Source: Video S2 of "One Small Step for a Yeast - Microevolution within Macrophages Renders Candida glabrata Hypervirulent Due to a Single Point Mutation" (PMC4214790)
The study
The authors co-cultured the pathogenic yeast Candida glabrata with mouse RAW 264.7 macrophage-like cells for over six months, moving the yeasts to fresh macrophages every day, and compared the passaged yeasts with the parental wild-type strain.

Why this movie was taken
It shows the parental wild-type strain (ATCC 2001), as the comparison for a similar movie of the passaged strain. Yeasts were sonicated to separate them and added at two per macrophage; after 60 min for uptake, unattached yeasts were washed away and filming began. Single panel, phase contrast at 630x, no fluorescent marker, 37°C and 5% CO2. Images were taken every 5 min; by the printed clock (h:min:s, 00:00:00 to 142:40:00), distinct frames in this file are about 20 min apart. Scale bar 10 µm. Red, green and black arrows, some numbered, were added by the authors to point out examples; they are not signal.

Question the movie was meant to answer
What happens to wild-type yeasts and to the macrophages over several days together, and when?

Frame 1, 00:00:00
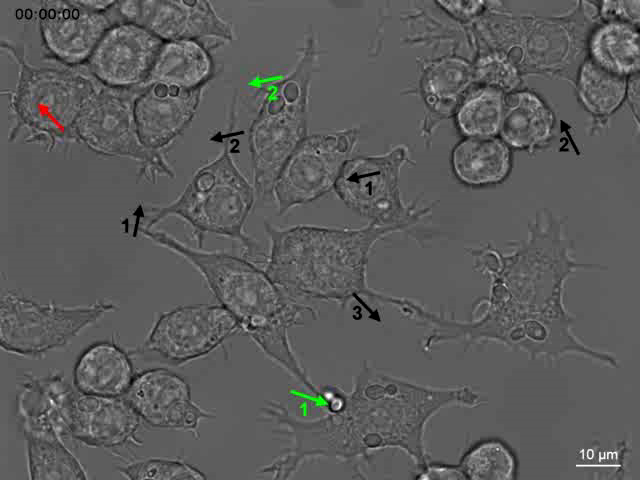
Two cell types share this dish: RAW 264.7 macrophages, which engulf particles and try to destroy them, and *Candida glabrata*, a small budding yeast. A macrophage normally wraps bound yeast in an actin-driven cup, seals it into a phagosome, then acidifies and loads that compartment with hydrolases. In other work, *C. glabrata* restrains this maturation, survives and buds inside, and does so without the hyphae that *C. albicans* uses to break out. The film therefore tests a slow contest: whether macrophages kill or contain wild-type yeasts, or whether the yeasts multiply until their hosts fail, while the macrophages may themselves divide.

Uptake is largely done and the infection is light. Several macrophages hold one to a few smooth, sharply walled ovals a few micrometres long, seemingly within the cell body and probably in phagosomes, whose membranes are not resolved here. Some lie in touching pairs, either mother and bud or two yeasts taken up together; one frame cannot tell. Many macrophages show no yeast. A highly refractile body at one macrophage's margin is probably a yeast still outside or only just bound. The hosts look healthy, with intact outlines and visible nuclei; many are spread with fine protrusions, while others are rounder and clustered.

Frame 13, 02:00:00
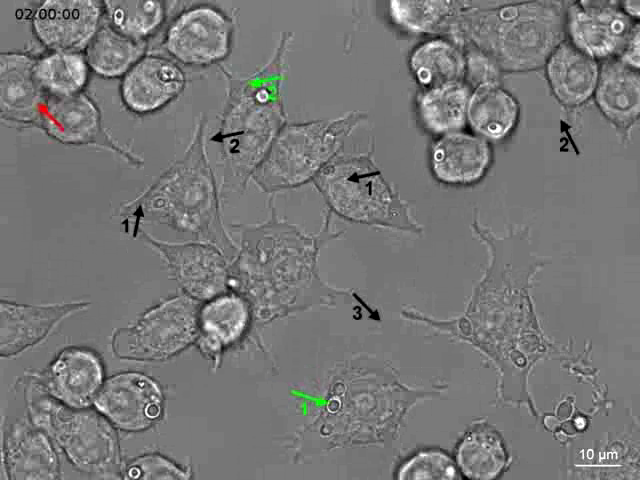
The macrophages are still behaving as healthy, dividing cells. The spread macrophage at the centre of the group rounded up within 20 minutes, was replaced by two abutting cells by 00:40, and these began to respread within the next hour: mitosis and cytokinesis, so infection has not stopped division here. A neighbour also rounded from about 01:00, but no second division is clear; it may be in mitosis or simply detaching.

Engulfed yeasts persist as intact, sharply outlined bodies, with no convincing increase in number. In the tight cluster, a yeast travelled with its host as that macrophage extended a lobe and rounded again by 02:00, supporting an intracellular position. Brighter yeast rims probably reflect focus, so they do not report killing or growth.

A small clump of free yeasts, some apparently budding, drifted in by 01:20. The macrophage nearest it now extends ruffled membrane toward it, probably actin-driven probing before capture; uptake has not happened.

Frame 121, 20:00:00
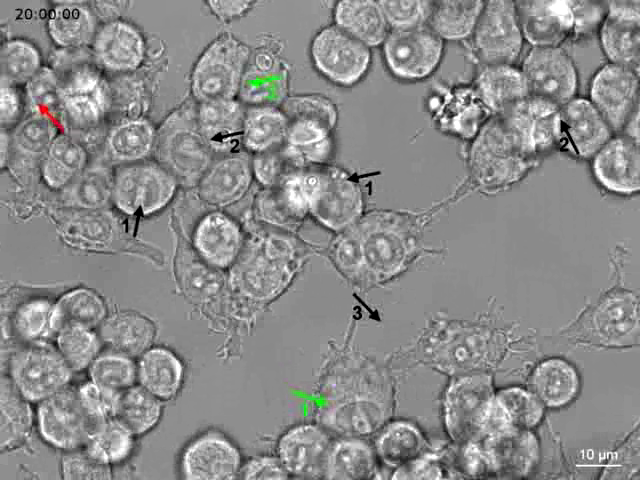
The macrophages are outgrowing the yeasts: over these 18 hours the host population roughly doubles, turning small groups into crowded, partly stacked clusters. Division is directly seen near arrow 3. A large binucleate macrophage, probably from the lineage that divided at 00:40, rounds up by 14:00 and is two cells by 14:20, about 14 hours after that division. Each daughter shows two nuclei by about 17:20, and a thin bridge still joins them, so these hosts cycle with extra nuclei, perhaps after incomplete cytokinesis.

Yeasts show no comparable expansion. The parent carries a row of about three sharply walled bodies at 11:00; after division one is clear in one daughter, and few are distinct by 20:00. Probably *C. glabrata* survives with little or slow budding while host division dilutes it; digestion, or concealment by thick clusters, could also explain the loss. The free clump is gone by 02:20, when its neighbour spreads across that spot with yeast-sized bodies inside; capture is likely, though drift is possible.

Beside the upper right cluster, one cell turns shrunken and blebbed between 19:00 and 20:00, probably a dying macrophage. It holds no obvious yeast, so this death cannot be tied to infection.

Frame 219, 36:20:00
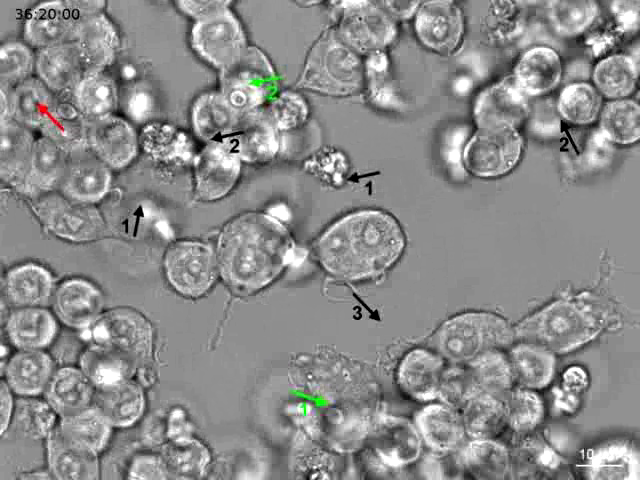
The macrophage population has shifted from net expansion to substantial loss, with many cells dying by an apoptosis-like route. The rounded cell at left black arrow 1 goes first, intact at 20:20 and a mass of refractile blebs at 20:40; two neighbours at right arrow 1 follow by 22:40, and the larger cell at left arrow 2 between 25:00 and 25:20. The cells at left arrows 1 and 2 carried central bars or plates beforehand, so they may have been in mitosis, though this is uncertain. The change to blebs takes about 20 minutes, whereas the remnants persist for many hours; pale balloons beside some suggest later membrane failure. Another central cell blebs by 30:40, and detachment opens gaps in the cluster.

Yeasts do not drive this by visible outgrowth: the dying cells release no yeast mass, and the host near green arrow 2 shows only one or two sharp bodies. Crowding, nutrient depletion, light stress or subtler infection damage are all possible. Survivors persist, including the binucleate daughter near arrow 3, which has lost most protrusions but is still tied to its sister by a narrow bridge. A bridge lasting about 22 hours suggests that the two never fully separated.

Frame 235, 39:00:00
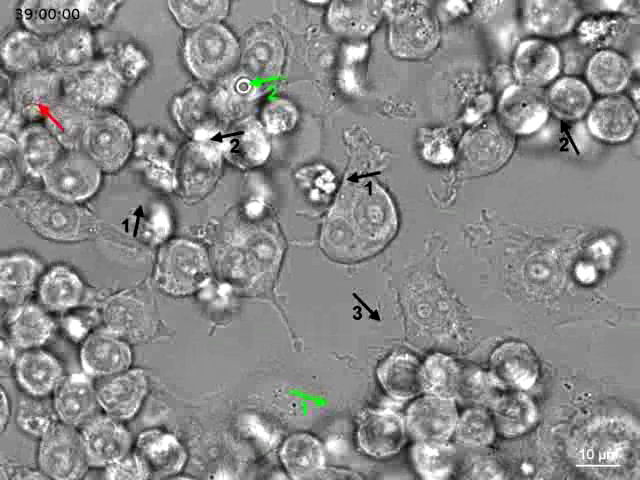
The surviving macrophages are respreading and crawling into the gaps left by lost neighbours, so the culture holds vigorous cells alongside dying ones. Two spread cells leave the lower right cluster from about 37:20 and flatten over open substrate with broad, ragged lamellae, probably by actin-driven protrusion with less crowding. The binucleate cell near arrow 3 moves up against the blebbed remnant at arrow 1 and sends a ruffled lamella past it by 39:00, stretching the bridge to its sister into a thin strand; its earlier loss of protrusions was therefore temporary, not decline.

Blebbed remnants persist, and some shift along survivors' margins. One now rests against a far-right spread macrophage. These cells may be tethering corpses for efferocytosis, the engulfment of dead cells, but no uptake is clear.

The yeast near green arrow 2 stays a single smooth body with no visible bud, consistent with persistence without growth, although its viability is unknown. The host near green arrow 1 loses its outline at 36:20–36:40 as its granules scatter over the substrate. From then only faint texture and granules mark the spot, more like a macrophage spread into a very thin sheet than an empty space, though detachment is not excluded.

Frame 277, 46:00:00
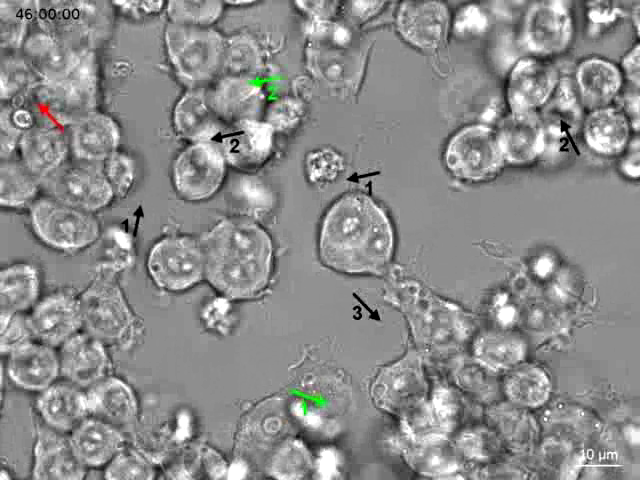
The surviving macrophages are pulling back from open substrate and regrouping, and some may be clearing their dead neighbours. The binucleate cell withdraws its lamella by about 41:20 and becomes compact without engulfing the blebbed remnant beside it. The strand to its sister, present since they divided, is last seen at about 40:00, so the pair finally part. The two spread cells above the lower right cluster draw back toward it; by 46:00 round, vacuole-like inclusions are visible there. Beside the upper right cluster, a macrophage shifts over the adjacent corpse, which is no longer distinct by 41:20, and later shows a round inclusion. This is suggestive of efferocytosis, but overlap or detachment could look the same.

Near the red arrow, a sharply walled yeast about 4 µm across comes into view by 40:40, with a smaller body beside it by 44:40. It may be budding, but a second yeast entering focus is equally possible. The yeast at green arrow 2 fades from view after 41:20, probably under thickened cells; killing is not shown. At green arrow 1 a very flat macrophage with a clear nucleus now spreads over the granules.

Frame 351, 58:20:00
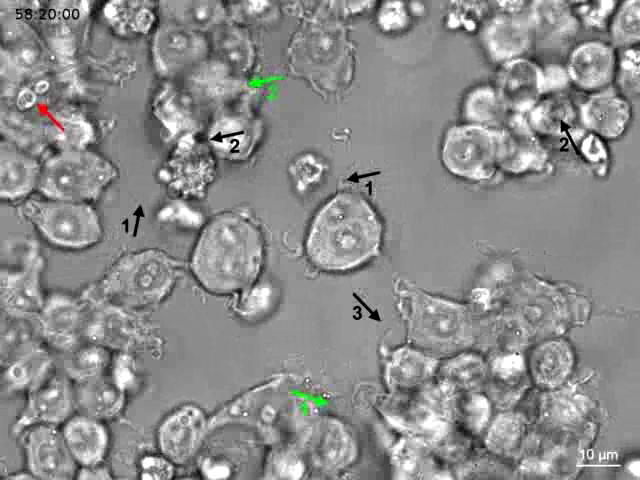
The macrophages are still dying one at a time, in the same apoptosis-like way, while the yeasts stay almost static. The round host below left arrow 2 keeps a smooth outline and clear nucleus until 58:00, then is a granular mass of blebs 20 minutes later. It holds no obvious yeast and none is released, so yeast outgrowth did not visibly burst it. More blebbed cells line the upper edge.

Survivors remain active. The large, apparently multinucleate cell left of the binucleate one, its sister from the 14-hour division, slowly parts from its smaller neighbour, leaving a thin bridge. By 56:20 their margins border a corpse beneath them, and the large cell then curves a process around it. This may be early efferocytosis, though engulfment is not shown. The spread cells above the lower right cluster flatten again.

Two yeasts are now distinct at the red arrow, the smaller nearer its neighbour's size. Bud growth fits, but focus could also explain it. Either way, twelve hours yield at most about one division, consistent with strongly restrained growth.

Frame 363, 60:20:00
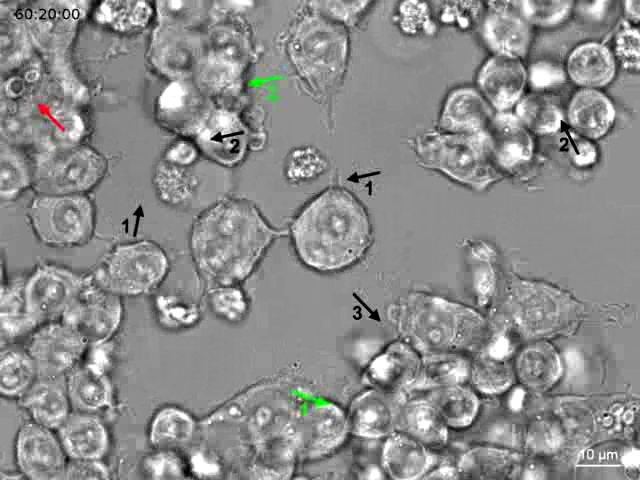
The dead macrophage below left arrow 2 now passes from apoptosis-like blebbing to apparent membrane failure. Its refractile blebs lose contrast by 59:00, a pale balloon swells from it by 59:20, and a faint granular remnant is left by 60:20. This fits secondary necrosis, the lysis of an apoptotic cell that no phagocyte has cleared, here within about two hours of blebbing. No yeast mass emerges.

The multinucleate macrophage stays in contact with the corpse beneath it without enclosing it, so clearance remains slow or incomplete. It forms a narrow bridge to the binucleate cell by 60:00, renewing contact with its sister, and loses its link to the left neighbour by 60:20. The new bridge could be adhesion or an early step toward fusion; shared cytoplasm is not shown.

The two red-arrow yeasts persist, and a faint third oval now lies against the larger one; a bud or a yeast coming into focus would both fit. Several round bodies become distinct in a flattened macrophage at the lower right, either grouped yeasts or vacuoles; their sudden appearance suggests exposure by flattening or focus rather than growth.

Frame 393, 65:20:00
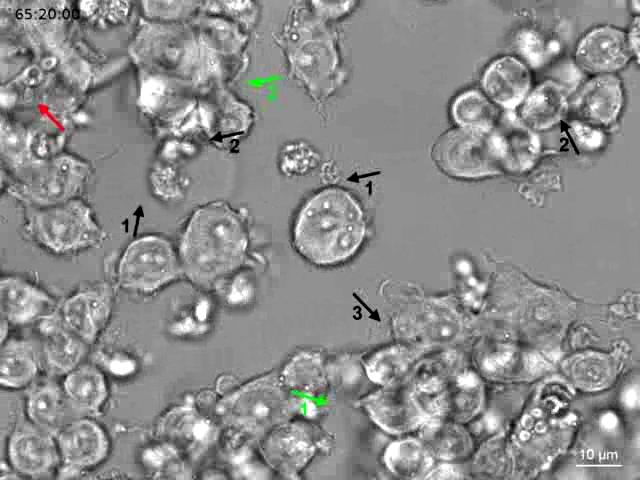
The macrophages remain motile while yeasts gather conspicuously in one host. The round bodies at the lower right now lie in a single elongated macrophage that has moved inward, with roughly seven visible against about four at 60:20. Their yeast size and sharp walls make grouped yeasts likelier than vacuoles. The rise could reflect budding, but further uptake or yeasts coming into focus are also possible; a free budding-like pair appears nearby at 61:20. By 65:00 the same host also holds a larger dark compartment with bright contents, perhaps an ingested corpse fragment. The host has not burst. At the red arrow three yeasts are distinct from 62:20, a large one with a smaller one on either side, so slow budding is likely there too.

The multinucleate macrophage's bridge to the binucleate cell breaks by 61:20 and it settles against its left neighbour, favouring transient adhesion over fusion. The binucleate cell extends a process toward arrow 1, retracts it by 62:40 and rounds up; its several inclusions could be vacuoles or ingested material. The corpse beside the multinucleate cell shifts around its margin without being engulfed, so clearance still lags. The broad flat macrophages near green arrow 1 contract, opening a gap.

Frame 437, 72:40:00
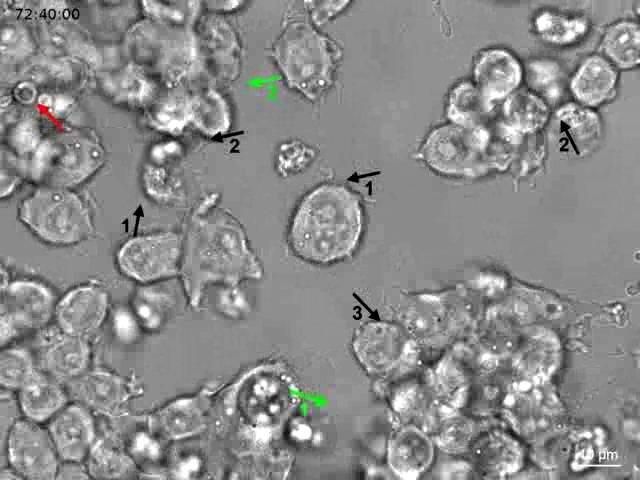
A macrophage near green arrow 1 opens a huge vacuole, the strongest sign of efferocytosis so far. The vacuole is absent at 70:00, but by 70:40 it is smooth, fluid-filled and about 13 µm across, with the host's cytoplasm pressed into a rim and a single bright sphere inside. Granular contents appear in it from 72:00, and by 72:40 it has drawn in to about 12 µm around several bright spheres. A pale, swollen body and bright blebs lay beside this cell at 68:00–69:00, so a phagosome that took in a corpse with much fluid fits. Engulfed yeasts or a swollen macropinosome remain possible, since sealing is not seen.

Clearance is uneven: the corpse near arrow 3 rides along the spread cells' margins without entering them. The multinucleate macrophage extends new processes, so survivors stay active, but another cell above the upper right cluster is blebbed.

The three red-arrow yeasts stay in contact, and the large one looks rounder and wider than at 50 hours, so it may be enlarging without further outgrowth. In the lower right host the dark compartment fades after 69:00, whereas walled or bright bodies of yeast size keep reappearing there through 72:40, without bursting; grouped yeasts remain the best reading.

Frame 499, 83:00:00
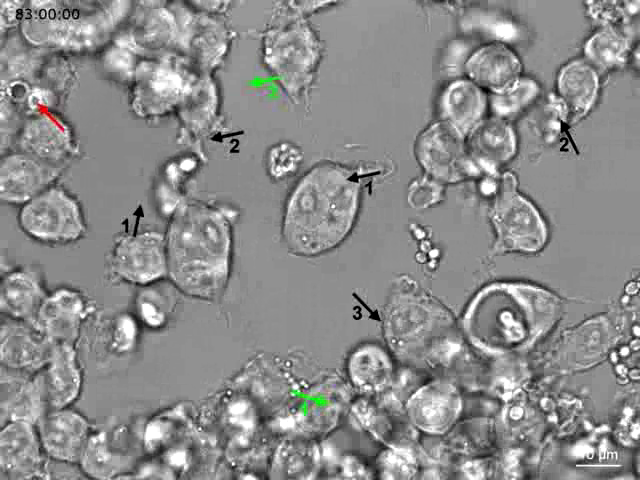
Some macrophages now clear their dead neighbours more convincingly, while free yeasts become conspicuous between them. Near arrow 3 a corpse is still outside at 79:20, a macrophage covers its place at 79:40, and by 80:00 that cell holds a sharply walled compartment about 13 µm across with bright bodies inside, its cytoplasm pressed into a rim. This fits efferocytosis completed within an hour, although sealing is not seen. The multinucleate macrophage probably does the same: a large vacuole with contents forms at 81:20 where a corpse disappears, then contracts by 82:20. The earlier vacuole near green arrow 1 has faded by about 75:00, so such compartments can shrink within hours.

Free yeasts drift in as chains and clumps from 73:20, when a branched chain of about a dozen crosses the gap; about 14 lie at the right edge by 83:00. Attached cells of unequal size suggest budding outside macrophages. Their source is unknown: they could be missed by washing, released elsewhere or offspring of either.

Inside, growth is slow but not absent. The largest red-arrow yeast now measures about 5 µm, against about 4 µm near 40–53 hours, with two smaller ones beside it, and the lower right host again shows a row of about six sharply walled bodies. No host bursts here.

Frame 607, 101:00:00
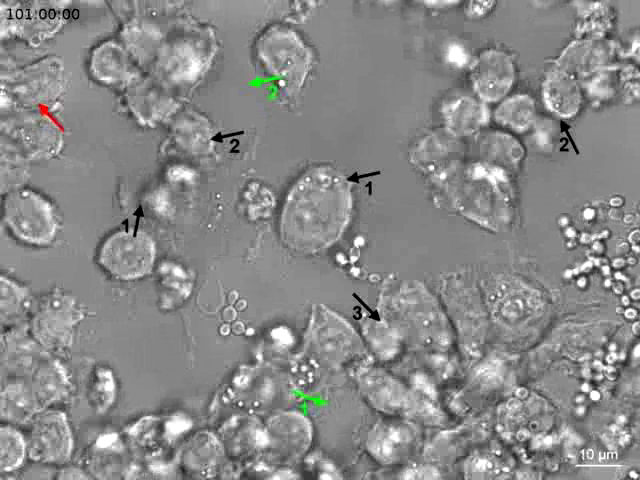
The macrophages contain and break down one large cargo, while outside them the yeasts are multiplying. Near arrow 3, the swollen compartment stays large until about 90:40, tightens around granular contents by 92:00, and by 93:20 leaves only clustered vesicles in a flattened, living host. Collapse within about three hours, after ten hours of little change, fits rapid fluid loss, as macropinosomes shrink by ion efflux (PMC9203271), followed by digestion of a corpse; round bodies remain at 101:00, so digestion is incomplete.

At the right edge, free yeasts build from about 14 at 83:00 to over 30 in a branching mass, with unequal attached pairs. Budding is the likely main source, though drifting clumps also join. One macrophage touches a yeast chain at 98:00, then withdraws without visible uptake. The lower right host still carries about seven walled bodies at 100:40, scarcely more than at 65 hours, so growth inside lags behind growth outside. The red-arrow yeasts are last clear at about 89:00; their fate is unknown.

The multinucleate macrophage spreads and thins from 89:00 until only faint texture, strands and granules mark its place by 101:00. It is probably an extremely flat sheet, since no blebbing or lysis is seen, but loss remains possible. It releases no yeast mass.

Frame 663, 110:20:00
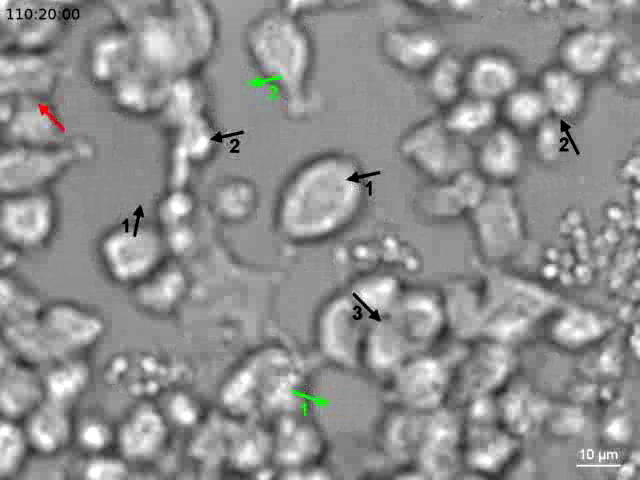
A macrophage that carried yeast-like bodies now dies and leaves them exposed, the nearest thing here to yeast escape. The host at the lower right, where walled bodies have been visible since about 60 hours, still has an outline and several rings at 106:20. It contracts to a granular mass by 106:40, and by 107:40 it is a bunch of about ten separate, refractile round bodies, many of them yeast-sized and larger than most blebs of earlier corpses. The bunch barely changes by 110:00. Host death uncovering persisting yeasts fits better than yeasts outgrowing and rupturing the cell, although some bodies are probably host blebs.

Outside, the yeasts keep budding. The free clump beside the binucleate cell grows from about six cells at 101:00 to ten or more by 105:40, with small buds on larger cells, though drifting yeasts may have joined it. Neighbouring macrophages do not visibly engulf it. The binucleate cell stays rounded with only a few peripheral bodies.

A macrophage near arrow 3 turns refractile by 108:40 but is then a rounded cell perched on its neighbours, so it is probably detaching rather than dying. A very thin sheet changes shape where the multinucleate macrophage flattened, so that cell may survive. Defocus at 110:20 blurs all outlines.

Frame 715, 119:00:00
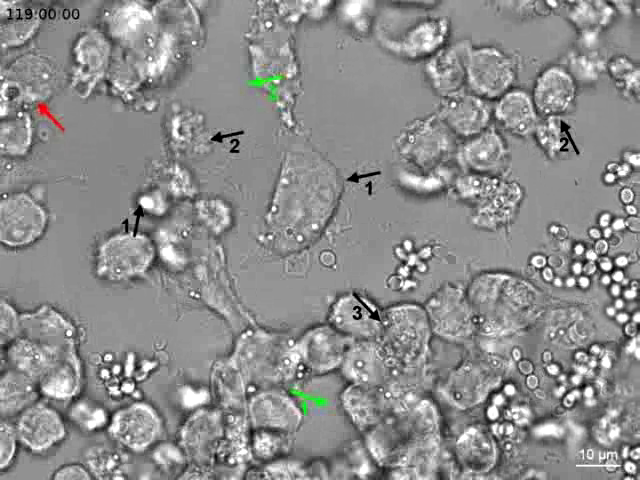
The macrophages keep splitting between vigorous survivors and individual deaths, while free yeasts increase little if at all. The binucleate cell stays round until about 114:40, elongates by 116:00 and flattens with fine protrusions by 119:00, so its long rounding was reversible. Its few small bodies do not multiply; at under 2 µm they are smaller than the free yeasts, so lipid droplets or vesicles are likelier. The beads clustered near green arrow 1 at 112:00 probably belong to the same class, as they disperse without yeast outgrowth.

Near left arrow 2, a stretched macrophage becomes granular by 114:20 and is a faint remnant by 117:20, consistent with death and lysis. Below the upper right cluster, a spread cell still intact at 117:20 is a mass of blebs by 118:00. Neither releases yeasts.

The clump near arrow 3 remains about ten cells, touching macrophages without uptake, and the right-edge mass holds at roughly 40–48 countable yeasts from 112:00. The bunch of round bodies left by the lower right host also stays about the same size. Nutrient exhaustion could be slowing budding; loss of daughter cells, or growth above the plane of focus, could also hide it.

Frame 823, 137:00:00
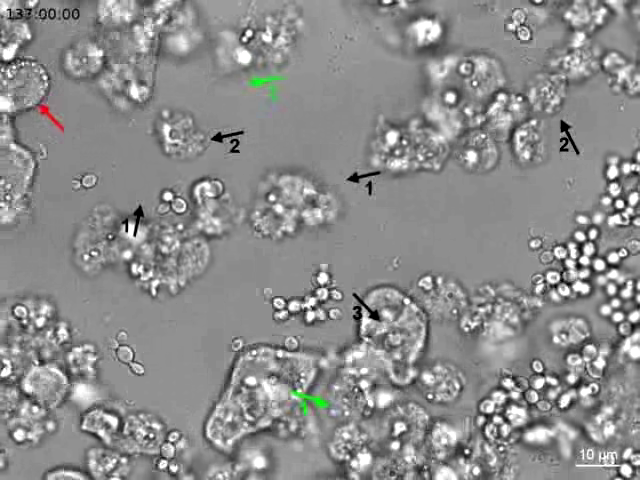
The macrophage population now fails much faster: the scattered deaths of earlier days become a wave, with most of the visible collapse between about 130:00 and 135:00. A very flat macrophage beside left arrow 1 contracts into a large mass of blebs by 130:00, the spread cells of the upper right cluster break up by 131:20, the round cell at left arrow 1 by 132:20, and the host near green arrow 2 by about 133:20. The binucleate cell keeps a smooth, spindle-shaped outline at 132:20 and is a mass of blebs 20 minutes later, with paler, swollen blebs by 135:40, consistent with apoptosis giving way to secondary necrosis.

This near-synchrony in separate clusters points to a shared stress, probably depleted or acidified medium to which free yeasts may contribute. No yeast mass bursts from these hosts, although a few round bodies on or in remnants could be yeasts.

A few macrophages survive. The one at green arrow 1 curves around a bright round body from about 123:40 to 132:20, then spreads with several inclusions, suggesting efferocytosis or mere overlap. Free yeasts remain intact, and small chains with unequal cells suggest some continued budding, but the main clump and the right-edge mass grow little.

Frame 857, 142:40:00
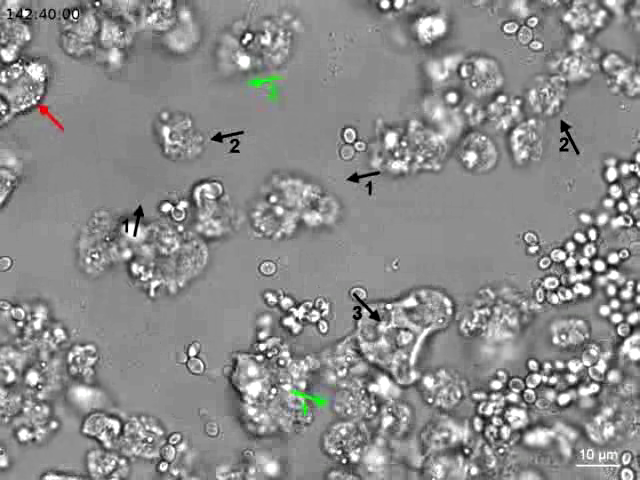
One of the last active macrophages clears a corpse while another dies, so phagocytic function persists almost to the end of this culture. The macrophage at arrow 3 sends a thin process over the granular dead cell beside it by 138:00, its margin borders the corpse by 140:00, and from 140:40 a smooth lobe encloses the corpse's place, with a round granular body inside. This stepwise advance is the clearest efferocytosis here, although phagosome closure is not resolved.

The macrophage at green arrow 1 remains spread with a sharp edge until 141:40, then is a granular, blebbed mass at 142:40. Its abrupt collapse after days of activity fits apoptosis under the suspected shared stress; it releases no yeast mass. The red-arrow macrophage still has an intact margin.

Free yeasts stay intact, and attached unequal cells suggest budding, but the main clump only turns and shifts at about a dozen cells. Yeasts touch both macrophages without visible uptake. Wild-type yeasts thus outlast most hosts. One host appeared to leave its yeasts behind when it died near 107 hours, but no host here was visibly burst by yeast outgrowth.

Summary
RAW 264.7 macrophages take up *C. glabrata*, probably into phagosomes, and hold it with only slow growth. From 0 to 20 h lightly infected hosts kept dividing (clear divisions at 00:40 and 14:20) and roughly doubled, while engulfed yeasts stayed few. From about 20 h, macrophages died one at a time, turning from smooth to blebbed within about 20 minutes; some corpses later swelled and faded, consistent with secondary necrosis. Survivors respread, crawled and apparently engulfed corpses into compartments of about 9–13 µm (70:40, 80:00, 81:20, and again near the end); one stayed large for ten hours, then collapsed between 90:40 and 93:20.

Yeasts at the red arrow went from one visible at 40:40 to three at 62:20, and the largest widened from about 4 to 5 µm. A lower right host held four to about seven yeast-like bodies from 60 to 101 h, then died at 106:40–107:40, leaving a bunch of round bodies, many yeast-sized. Free yeasts arrived as a branched chain at 73:20, rose at the right edge from about 14 (83 h) to over 30 (101 h), then levelled at 40–50 from 112 h. Scattered deaths became a wave at 130–135 h. By 142:40 most hosts were granular remnants among intact free yeasts.

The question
Mostly answered. The macrophages expand to about 20 h, die singly from about 20 h, and collapse nearly completely after about 130 h (compare 00:00, 39:00 and 142:40). Wild-type yeasts persist for days with slow intracellular growth (40:40, 62:20, 65:20), then multiply outside hosts (83:00, 101:00). I saw no host burst by a growing yeast mass, but the host at 106:40–107:40 probably exposed its yeasts when it died. In primary human macrophages, hosts full of wild-type yeasts burst after 2–3 days (PMC12977481), so slow escape is expected. In the companion movie of the passaged strain, yeast masses are obvious by about 13 h and most visible hosts are remnants by about 83 h.

The movie does not show whether engulfed yeasts were killed, nor where the first free yeasts came from; escape outside the field remains possible. Thick clusters, focus changes and the lack of an uninfected control prevent attributing macrophage death to infection.

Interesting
1. Growth differs by location. Free yeasts more than doubled at the right edge within 18 h, while the red-arrow yeasts took about 20 h to go from one to three and the lower right host gained few. Viable *C. glabrata* replicates in poorly acidified phagosomes (PMC4006850), so nutrient limitation may restrain it more than digestion. Moderately sure, since crowded hosts hide yeasts and drifting clumps inflate counts. Test: follow fluorescent yeasts with a dividing-cell dye and an outside-only stain, in three dimensions.

2. Macrophages apparently clear dead neighbours slowly and selectively: some corpses vanished into large, fluid-filled compartments, while others stayed in contact with survivors for many hours. Corpses may differ in "eat-me" signals, or hosts in capacity. Fairly sure of uptake near arrow 3 (80 h and 138–141 h), less sure of selectivity. Test: annexin V and pH-sensitive corpse labels, with and without phosphatidylserine blockade.

3. Separate clusters collapsed together at 130–135 h, after free-yeast growth had already levelled off at about 112 h. Depleted or acidified medium, perhaps worsened by yeast metabolism, could explain both. Timing is fairly certain, cause is a guess. Test: measure glucose and pH, refresh medium beforehand, and compare uninfected cultures and conditioned medium.

